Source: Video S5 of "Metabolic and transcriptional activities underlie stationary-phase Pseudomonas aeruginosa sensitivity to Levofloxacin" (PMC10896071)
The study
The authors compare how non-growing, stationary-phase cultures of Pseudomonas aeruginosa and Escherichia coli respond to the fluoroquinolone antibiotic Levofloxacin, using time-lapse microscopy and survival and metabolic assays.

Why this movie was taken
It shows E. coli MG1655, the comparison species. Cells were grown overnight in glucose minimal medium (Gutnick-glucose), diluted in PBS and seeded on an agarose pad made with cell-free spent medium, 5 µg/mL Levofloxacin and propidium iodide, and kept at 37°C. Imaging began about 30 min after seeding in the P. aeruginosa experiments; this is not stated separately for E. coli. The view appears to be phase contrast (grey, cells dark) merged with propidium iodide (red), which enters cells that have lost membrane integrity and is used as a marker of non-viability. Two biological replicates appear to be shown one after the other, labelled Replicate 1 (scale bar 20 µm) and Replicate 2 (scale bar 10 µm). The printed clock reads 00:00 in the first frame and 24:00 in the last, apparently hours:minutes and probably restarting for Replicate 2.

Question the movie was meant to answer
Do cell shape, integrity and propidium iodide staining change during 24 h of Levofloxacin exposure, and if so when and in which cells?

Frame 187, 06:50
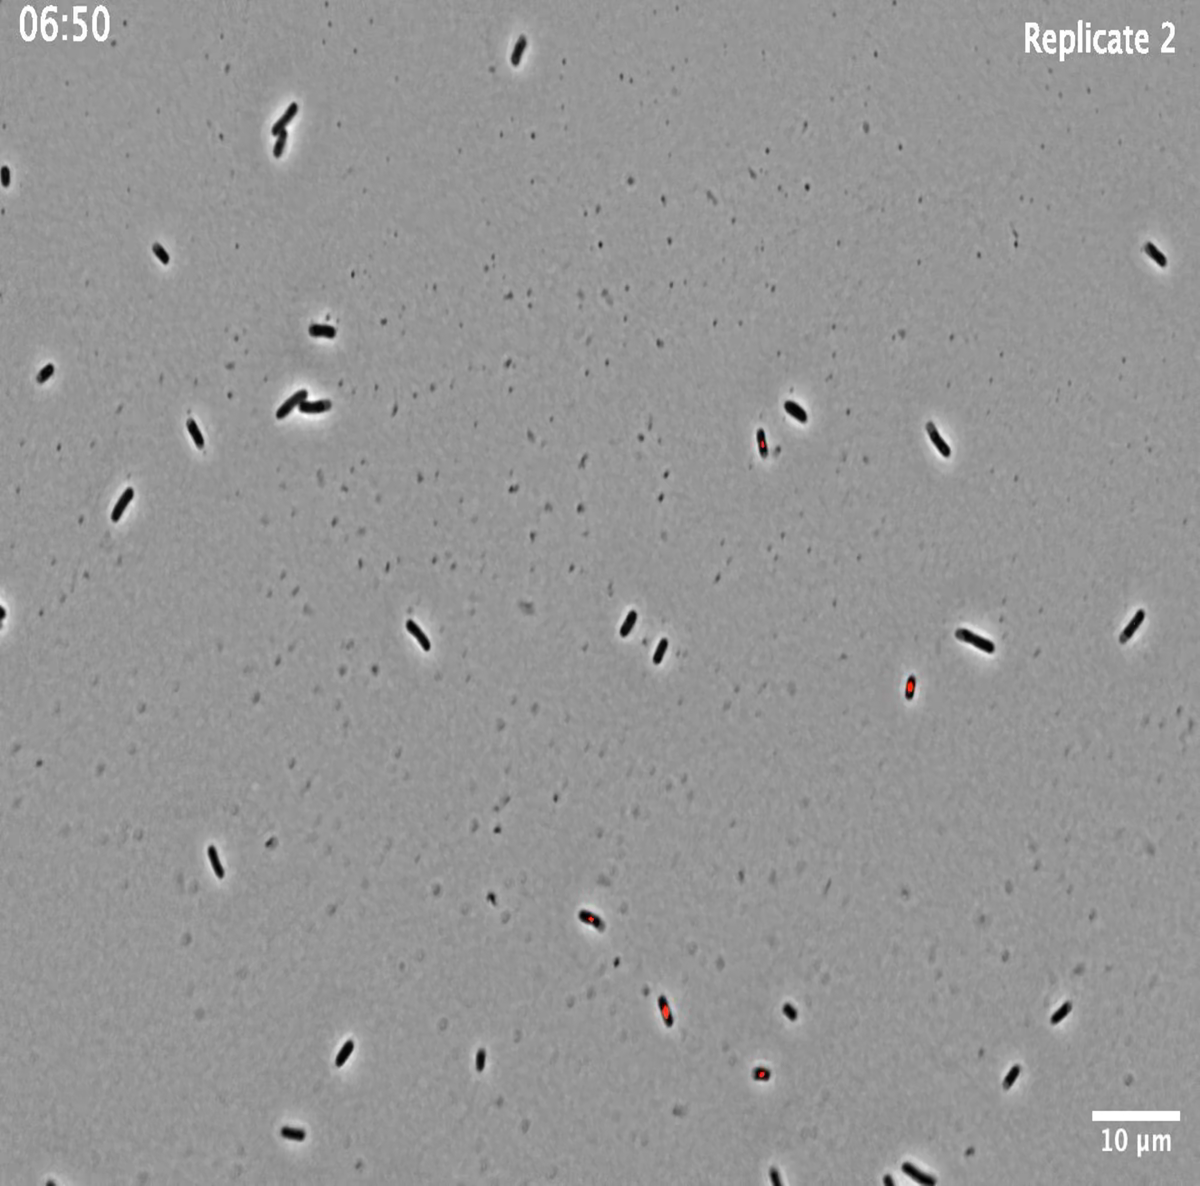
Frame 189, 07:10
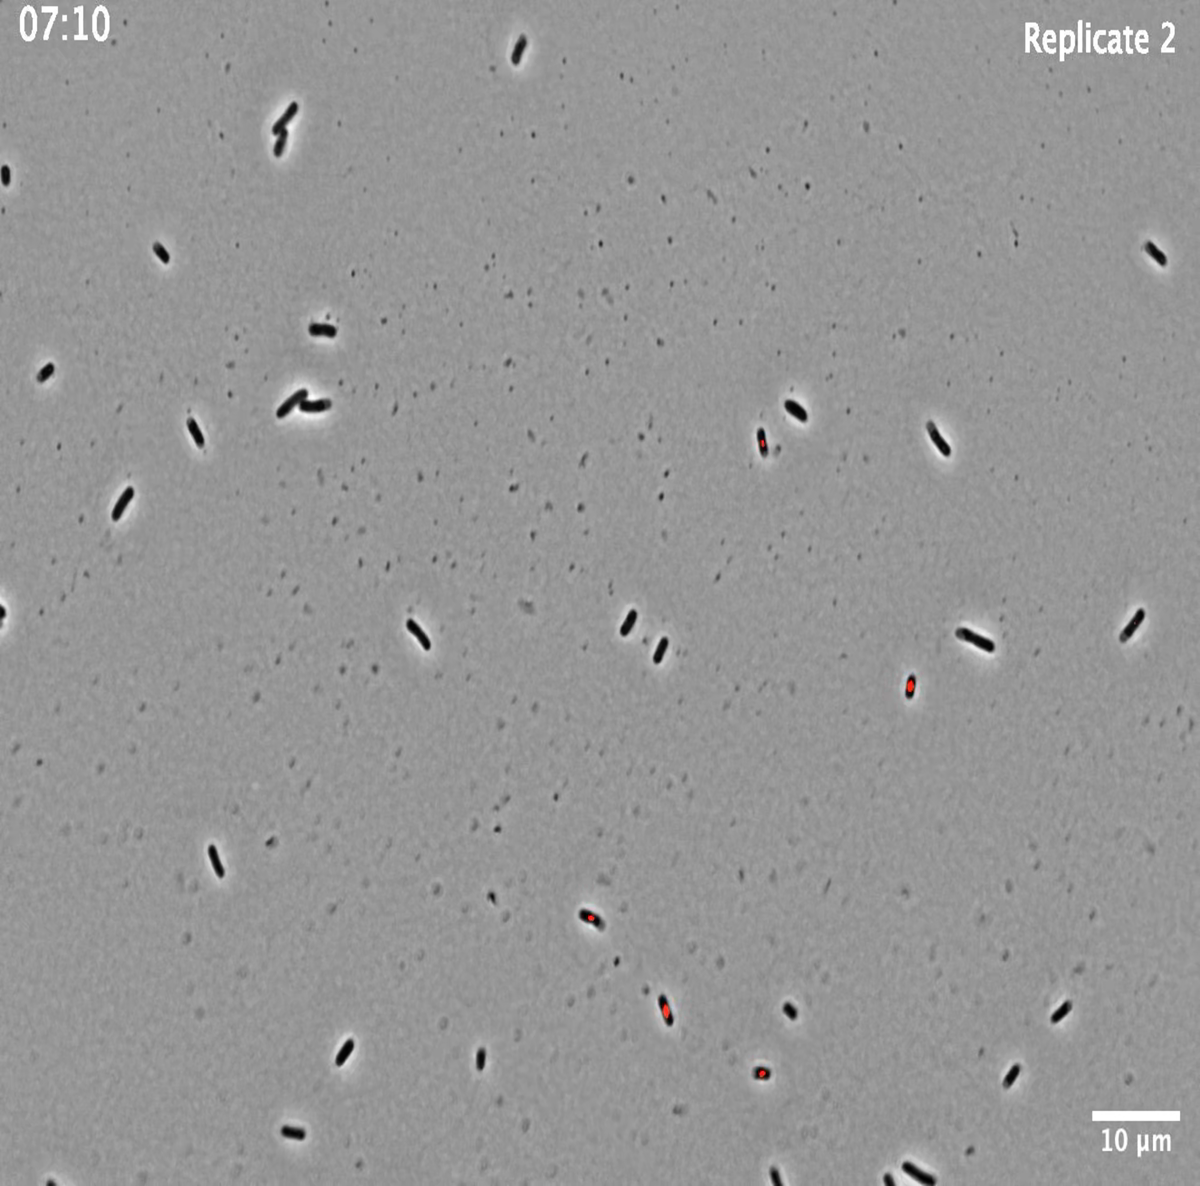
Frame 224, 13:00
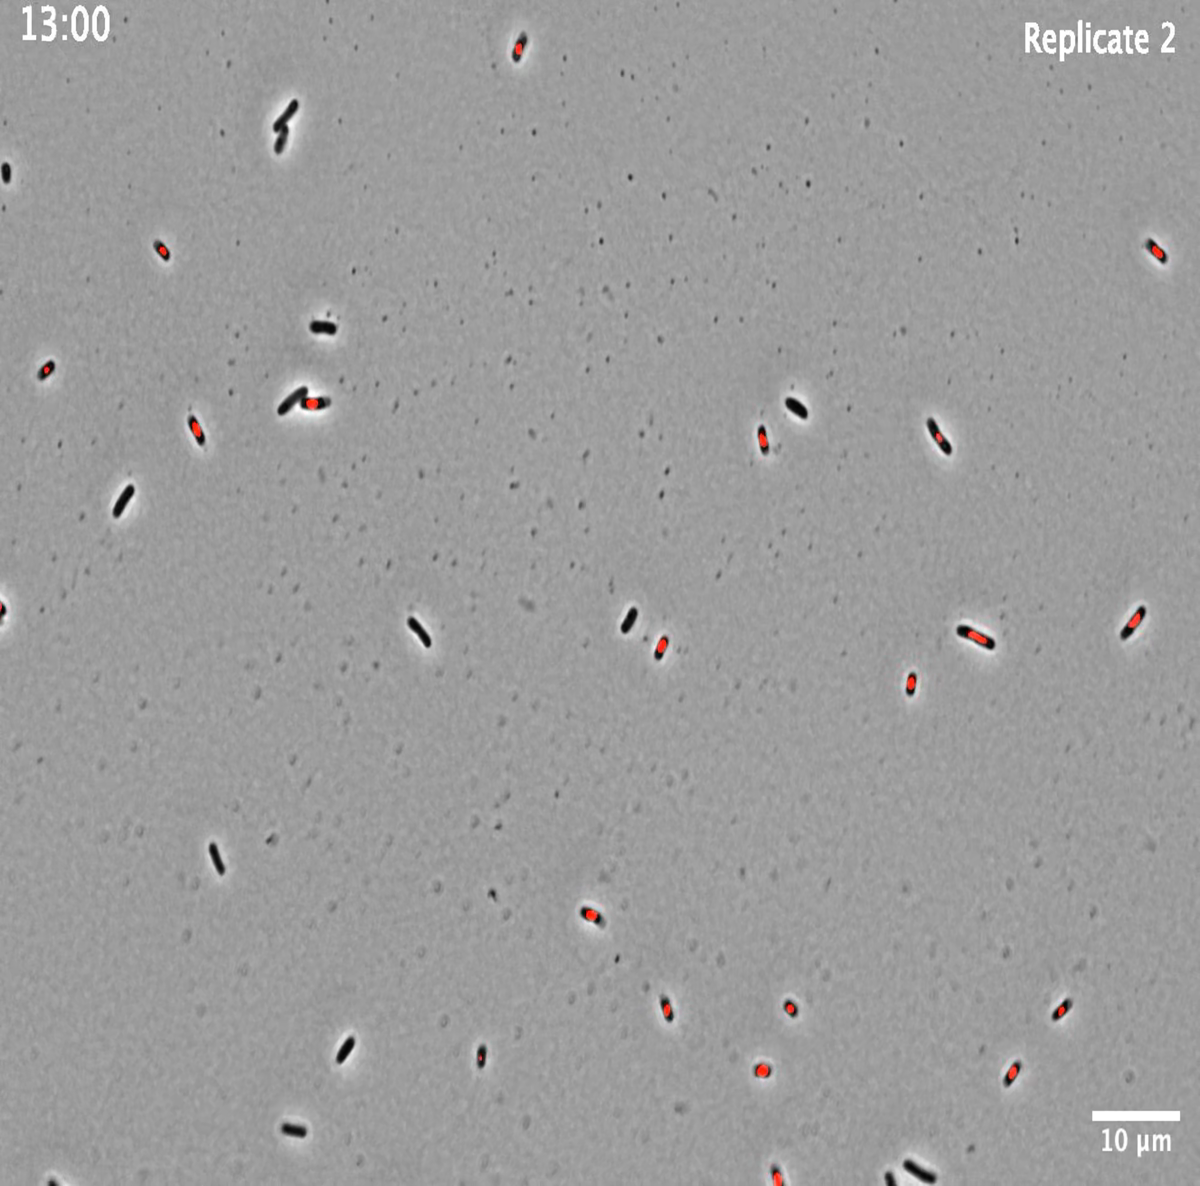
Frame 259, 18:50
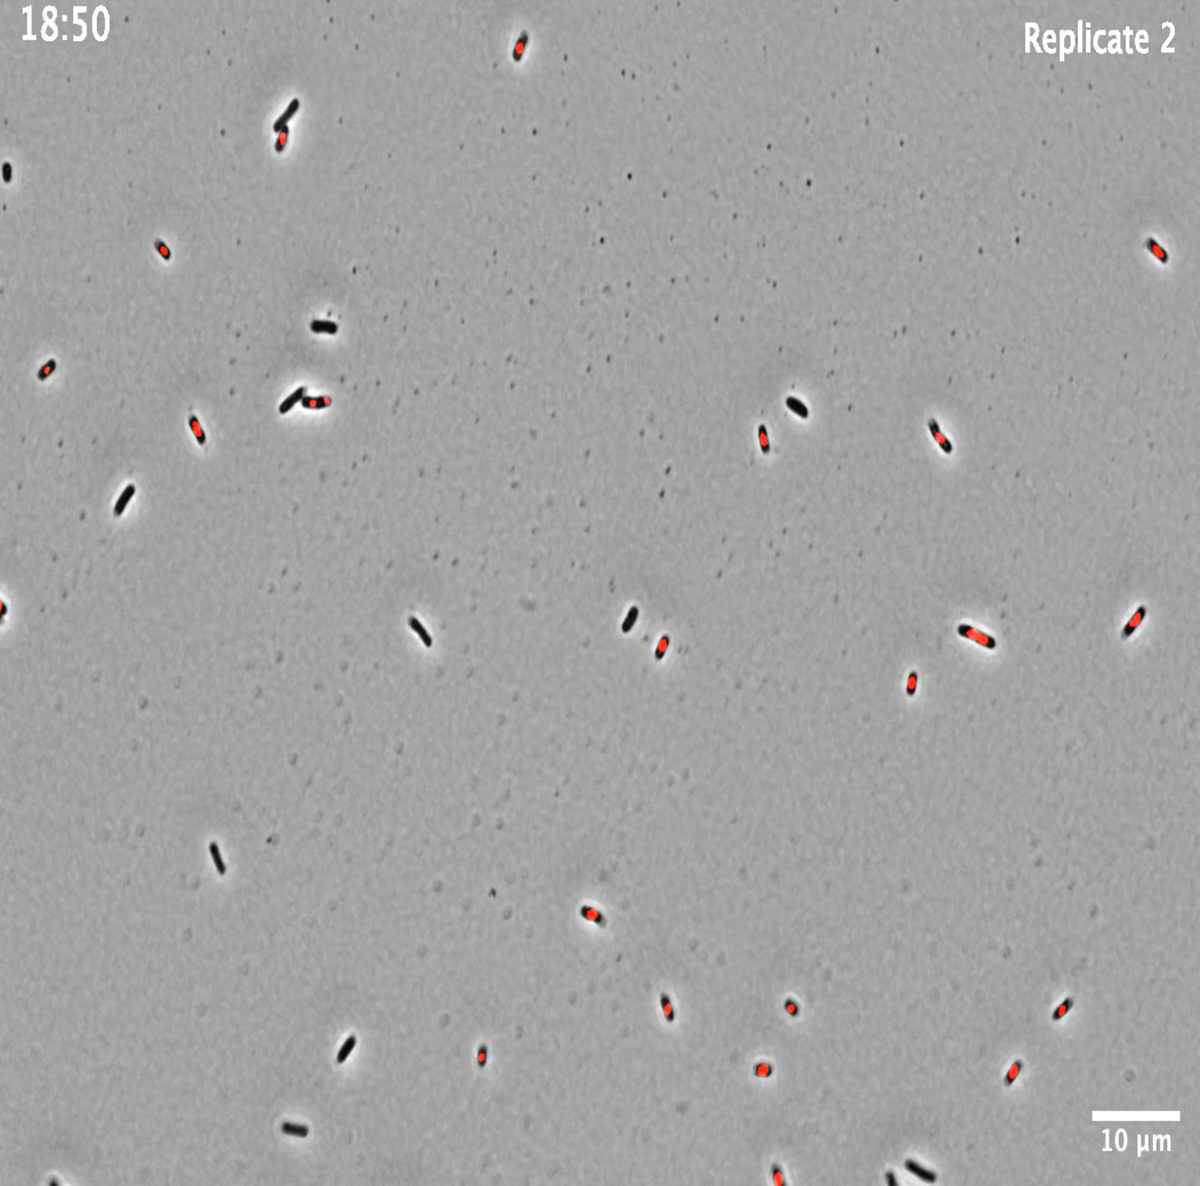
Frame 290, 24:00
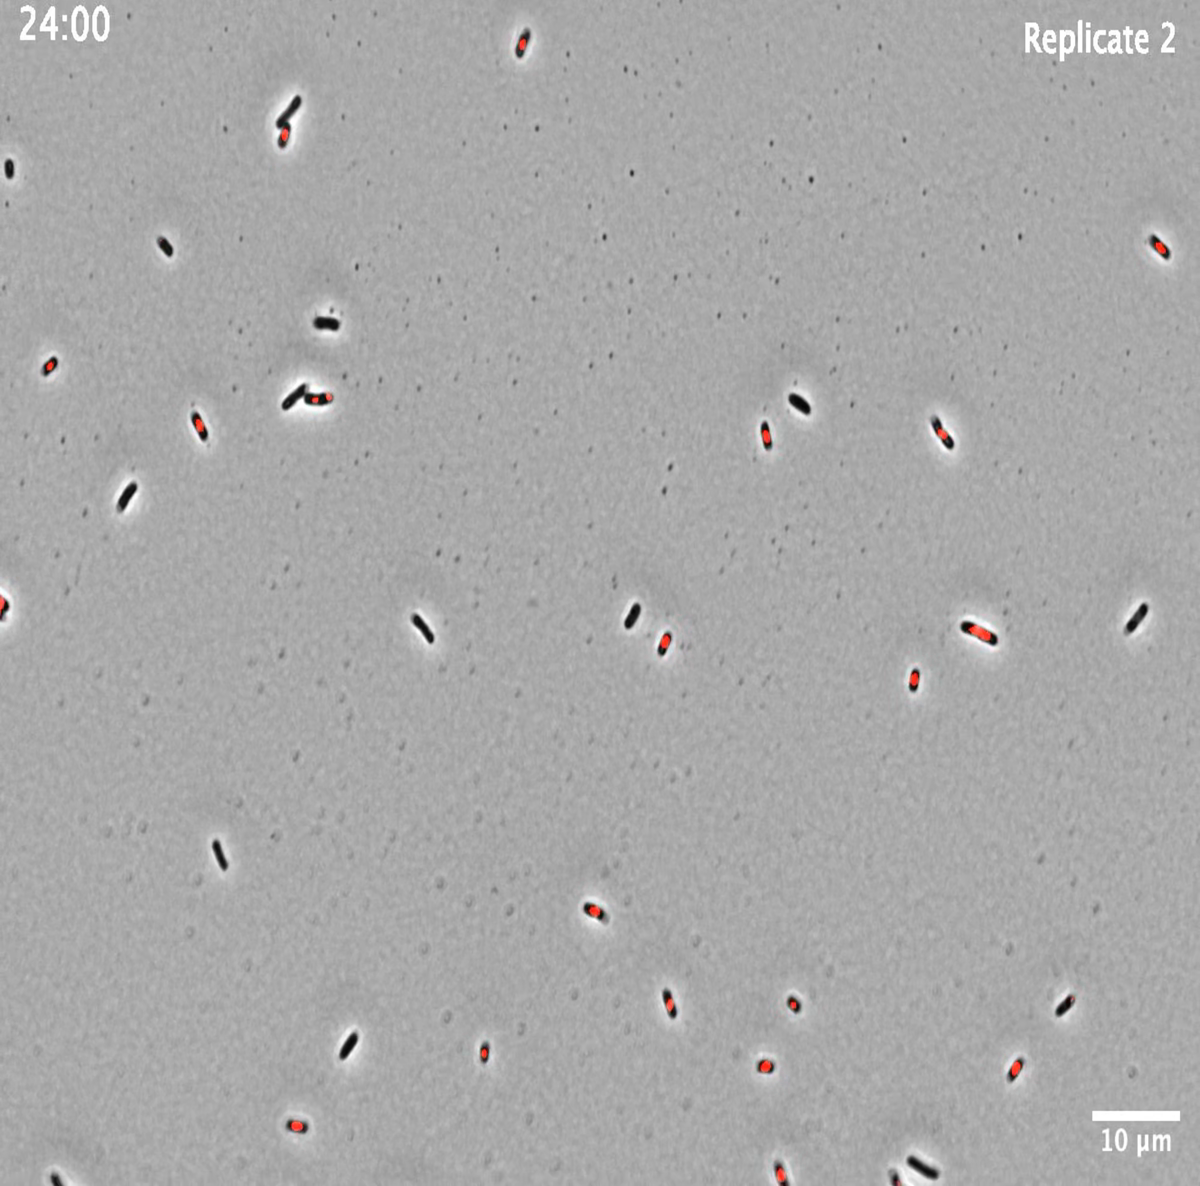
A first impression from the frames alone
Strongly stained rods become dye-negative late in exposure while remaining rod-shaped. Seen: the right-edge rod holds bright dye for about 10 h, then loses it within roughly 40 min (19:40-20:20); its central zone is then paler than before staining. Two others fade at about 22:00-23:20 while neighbours stay stained. Inference: chromosome breakdown and loss of dye-binding DNA, or resealing with dye efflux. Either way, a 24 h snapshot would count breached cells as intact. The paler centre favours DNA loss in the first rod only.

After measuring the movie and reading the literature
Some dead-stained bacteria later look unstained
In a 24-hour film of antibiotic-treated E. coli, 3 of 22 bacteria that had taken up a dye marking leaky cells lost it again after 10 to 12 hours while keeping their rod shape, so a single late picture could miscount them as intact; the cause was not tested, but loss of the DNA the dye binds is likeliest and has been described before in another bacterium.

The test that would settle the cause, a second DNA stain or raw dye intensities, is not available; what follows is about what can be seen.

Propidium iodide marks a bacterium whose envelope has failed, and is usually read as a one-way mark. In Replicate 2, 3 of 22 stained E. coli rods (of 32 tracked) lost it by 24 h. The right-edge rod stained from 07:20, held its red for 12.5 h and lost it at 19:50-20:20 (132, 104, 62, 0 px). The other two stained for 10.5 and 11.3 h and cleared between about 21:40 and 23:10. Only the right-edge rod was abrupt: upper-left declined for about 100 min first and lower-right took about 90 min. Eighteen other stained rods ended at 0.78-1.00 of their peak; one in a touching pair fell to 0.37. Length, width and halo of the three rods barely changed, excluding focus, drift and collapse.

Steady bleaching alone does not fit. From the five hours before each fall, red area would have needed 50-165 h to reach zero; the falls were 53-329 times faster. In the last two hours the margin narrows to 36- and 9-fold for the two smaller rods, and the display clips both ends.

One part of the first reading fails. The right-edge rod's pale centre appeared with staining, hours before clearing (about 0.26 of background before, 0.29 after, allowing for red spill), so it marks the breach and not DNA loss. The two smaller rods end with centres as dark as never-stained rods, which leaves resealing open.

Replication is weak. Replicate 1 has 8 of 97 stained objects that clear slowly, with steps that follow video compression. None of three P. aeruginosa movies repeats the exact form; dead cells there fade slowly or shrink as they lose dye.

Late loss of dye-binding DNA from dead cells is my best explanation (about 60%), inferred and untested. Light damage (about 20%) and resealing (about 10%) remain.

The paper does not report it. Fig. 2B scores cells at 0, 1, 3, 5, 7 and 24 h, so a rod stained and cleared between 7 and 24 h could count as intact and PI-negative; all three stained after 7 h. How the authors scored these cells is unknown, and the effect would be at most 3 of 32 rods here. Fig. S3 could not be opened.

PMC5007472 already described rapid dye loss in shape-retaining ghosts of C. glutamicum, with matching DAPI loss. What is left is a new species and drug, a long dwell, and a caution about endpoint staining.

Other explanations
1) Bleaching or light-driven DNA nicking crossing a display floor: about 20%. Test run: the slope of red area over the preceding 5 h predicts 50-165 h to zero, and the actual falls are 53-329 times faster, so steady bleaching alone fails for all three. Against my rejection: in the last 2 h the ratio is only 36 (upper-left) and 9 (lower-right) for area, 13 for upper-left's summed red; red is clipped at top and bottom; and P. aeruginosa movies do show population-wide slow decline (median end/peak 0.44-0.57). Nicking that ends in sudden DNA loss is not excluded. 2) Resealing with dye efflux: about 10%. For: the two smaller rods end with centres as dark as never-stained rods; reported in Shewanella (PMC4685271). Against: the right-edge centre stays pale, no growth is seen, 10-12 h of staining. Untested without washout or re-staining. 3) Codec: about 5% for Replicate 2; main falls avoid frame 271, where the right-edge residue is wiped to zero, but Replicate 1 steps fall near frames 31, 61, 91 and 121. 4) Focus or drift: about 2%. Remainder: unknown.

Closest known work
Nearest: PMC5007472 (opened; Sci Rep 2016), PI time-lapse of antibiotic-treated C. glutamicum. Same: PI+ cells keeping their shape as ghosts lose PI rapidly while other dead cells hold a plateau; faster than bleaching (1-3%); lower PI matched lower DAPI. Left as new: stationary-phase E. coli under levofloxacin, a 10-12 h stained dwell before loss, no visible lysis at the loss, in 3 cells. PMC4685271 (opened): Shewanella biofilm turns PI-negative after a respiration switch, read as repair; different trigger. PMC4337318 (opened): the passages read concern SYTO9 bleaching, not late PI loss. PMC6482146 (abstract only): PI overcounts dead cells, the opposite error. PMC2670838 (abstract only): ciprofloxacin chromosome breakage in single E. coli, no in-situ PI loss.

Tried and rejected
Focus and drift (rejected). Steady bleaching alone (rejected by pre-loss slope, with weaker margins in the last 2 h for two cells). Pale centre as a sign of DNA loss (rejected: precedes loss). Replicate 1 as a test of abruptness (failed: falls of 150-420 min, codec steps). P. aeruginosa movies as exact repeats (failed: fast candidates shrink or change shape, S3 frames 70-75, S1 frames 20-24; S6 fades over hours). Automatic counts of 3, 18 and 3 cleared blobs in S3, S1, S6 use fixed masks and are not cell counts.

